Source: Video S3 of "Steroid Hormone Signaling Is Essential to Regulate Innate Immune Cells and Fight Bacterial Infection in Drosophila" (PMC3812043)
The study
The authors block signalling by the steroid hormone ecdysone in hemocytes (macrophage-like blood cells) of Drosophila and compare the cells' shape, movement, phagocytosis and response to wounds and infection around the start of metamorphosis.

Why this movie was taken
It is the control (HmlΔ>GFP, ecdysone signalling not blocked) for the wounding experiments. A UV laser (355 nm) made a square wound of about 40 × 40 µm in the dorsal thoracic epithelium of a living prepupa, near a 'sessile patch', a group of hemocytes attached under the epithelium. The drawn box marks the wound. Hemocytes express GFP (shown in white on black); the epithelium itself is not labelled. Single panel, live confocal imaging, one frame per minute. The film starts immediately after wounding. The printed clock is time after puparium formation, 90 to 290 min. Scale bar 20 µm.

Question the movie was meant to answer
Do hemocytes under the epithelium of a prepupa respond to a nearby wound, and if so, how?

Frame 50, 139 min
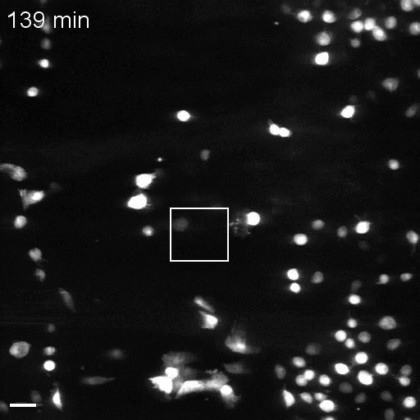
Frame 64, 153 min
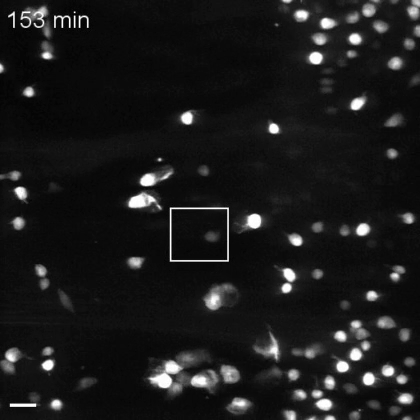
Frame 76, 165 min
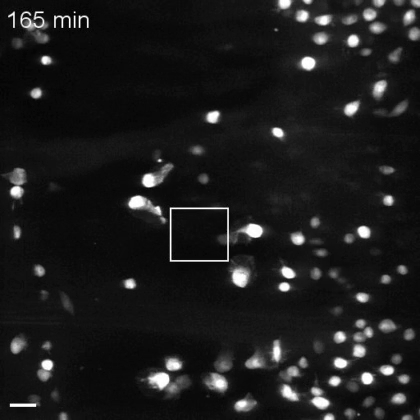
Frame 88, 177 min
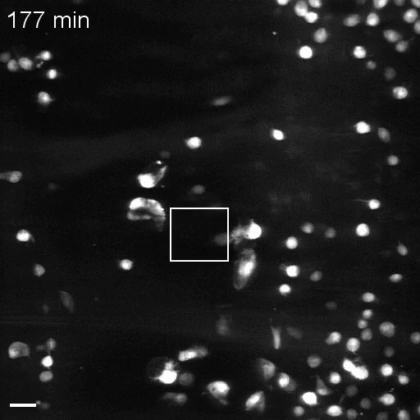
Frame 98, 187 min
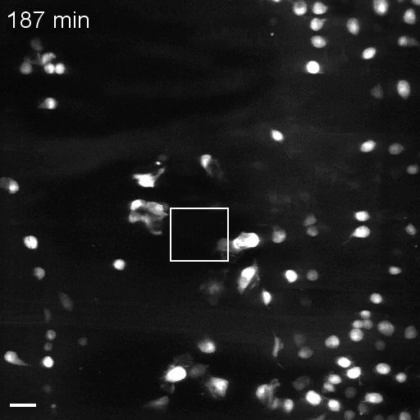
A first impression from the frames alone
Successive hemocytes appear split in two at nearly the same place, suggesting a fixed linear structure and not only a folded leading edge. Seen: the leading patch cell (139-147 min) appears as a bright bar and a body separated by a thin dark gap. A dim patch cell (181 min), the crescent cell (204-208 min) and the bright patch cell (226-232 min) also show a bar or small fragment parted from the body. By eye, the gaps fall within roughly 10 µm of one another along the wound-patch axis and run obliquely or crosswise, close to faint horizontal striations that become visible later. The notes explained each case as an upfolded leading edge. Inference: a thin fixed obstacle, such as a muscle edge, nerve, trachea or epidermal fold, may mask part of each cell or make it climb and ruffle. Such a structure could slow and steer recruits from the patch. At least one bright ridge elsewhere (147-153 min) shows that folding also happens away from this strip.

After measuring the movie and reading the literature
Blood cells look cut at one fixed edge
In one fly prepupa, seven of the eight blood cells seen crossing one particular line near a wound looked briefly cut in two by a thin dark gap that stayed put while the cell moved through it, so the gap belongs to the surroundings (a tissue edge or an overlying fold) and not to the cell.

What cannot be settled comes first: this is one animal in one GFP channel without z-stacks, so the cause of the gaps is untested. What is seen is that 7 of 8 hemocytes crossing one line look cut in two there.

In this control prepupa, cells from the lower-left group (the lateral stripe in Fig 4B) move towards a laser wound. About 54 um short of its centre the leading cell (frames 48-60) appears as two pieces separated by a dark slit. The piece ahead grows as the piece behind shrinks: its share of the signal rises from 0.09 to 0.95 while the slit stays within a few pixels of one line. The same handover was measured in three more cells (frames 90-95, 112-119, 135-138), and kymographs show a stationary dark band. A fold in the cell's own front should travel with it. These four gaps span 7.4 px, about 6 um.

I then looked for crossings the first reader had not listed. A cell moving down, away from the wound, splits at the line (frames 112-115). Two small late cells do so too (frame 159; frames 172-173). One does not: at frames 192-194 a cell dims as it crosses but never shows two parts. The gaps lie roughly 0-5 px from a background edge measured separately, the upper border of a striated strip. The count of eight is by eye; automated trackers missed most of them.

The fixed structure may be a tissue edge that cells climb over or under. Thin bars form beyond the line before the body follows, gap angle varies, and three of eight cells linger there for about 5-12 minutes. Or an overlying cuticle pleat may hide or bend the light: imaging was through cuticle, and two cells lose about a fifth to a quarter of their signal and partly or wholly regain it. A field-wide test for fixed horizontal stripes was negative in S3 (r 0.07), but it is blunt. I lean slightly to a physical edge.

Slowing is only suggested: other cells cross in about 4-7 minutes, and none was compared with cells off the line. Steering is untested.

S1, S2 and S4 showed no such crossing, a weak negative. The searched text and Figure 4 do not mention it. The nearest paper opened, PMC11894099, shows hemocytes deforming in pupal wing channels. What is left is a local, perhaps purely optical, case at an open edge in the prepupa.

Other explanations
1. Folded or ruffled leading edge: predicts a gap moving with the cell. Against: static gap in 4 of 4 quantified crossings and recurrence at the line in 7 of 8. For: A at fr 43-47 has a separate bar and a gap near y 322 before the main crossing, and gap slopes differ between cells, so some ruffling occurs. About 3%.
2. Two cells touching or overtaking: against, A-D are single before and after, with monotonic handover. About 1%.
3. Display, compression or scanner artefact: about 2%. Against: the gap appears only where a cell overlaps the line. For: a check found fixed vertical stripes in S3 (r 0.63, null maximum 0.52), possibly scanner pattern or stationary cells, but these run the wrong way for this gap.
4. Optical mask or lens effect of cuticle: live rival, about 39%.
5. Chance or selection: the strip was first chosen by eye because gaps clustered. Against: E, F, G and the background edge were not used in that choice; H counts against.

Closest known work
Nearest opened: PMC11894099 (by keyword): Drosophila hemocytes in narrow pupal wing channels deform and squeeze nuclei. Same cell type and confinement theme; differs in later stage and closed vessels. Left as new: successive prepupal hemocytes appearing split at one fixed open edge on the way to a wound, cause unknown.
PMC3863427 (by keyword): ecdysone activates hemocyte motility, prepupae imaged through cuticle; keywords returned nothing on obstacles or split cells.
PMC10560556 (by keyword): prepupal hemocyte types and imaging; nothing on obstacles returned.
Abstract only, not opened: PMC6122984 (hemocytes cross wing vein walls to wounds), PMC8735623 (embryonic macrophages against tissue resistance), PMC4855724 (larval muscles at metamorphosis).

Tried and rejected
Slit map and first handover detector: swamped by box edges and dense patches. Isolated-cell tracker: one moving split event in S3, crossing B, none in S1, S2, S4. Looser version: S3 five handovers, one being crossing C; two others are pairs of cells, two not inspected; S1's two are neighbouring or passing cells; S2's two are neighbours or blur. Low sensitivity, so absence elsewhere is weak. Centroid-crossing tracker found only one of 8 crossings (G), so the denominator of 8 is by eye. Split rates per region are contaminated by touching cells and not used.
Fixed-stripe test, split-half r: S3 columns 0.63 (null max 0.52), rows 0.07; S1 columns 0.24 (null max 0.26), rows 0.01; S4 columns 0.69, rows 0.68 (above null); S2 columns 0.67, rows 0.65 (within null). Stationary cells confound it. My by-eye impression of fixed stripes in S1 is therefore not upheld and was withdrawn as support for the optical rival.
Background registration was unreliable (correlations 0.06-0.15 early; an apparent 5.5 px shift later), so positions are raw; the edge reads stable in a check. The cells' joint slope of gaps (7.5 deg) is near the edge, but A's 20 deg is not.

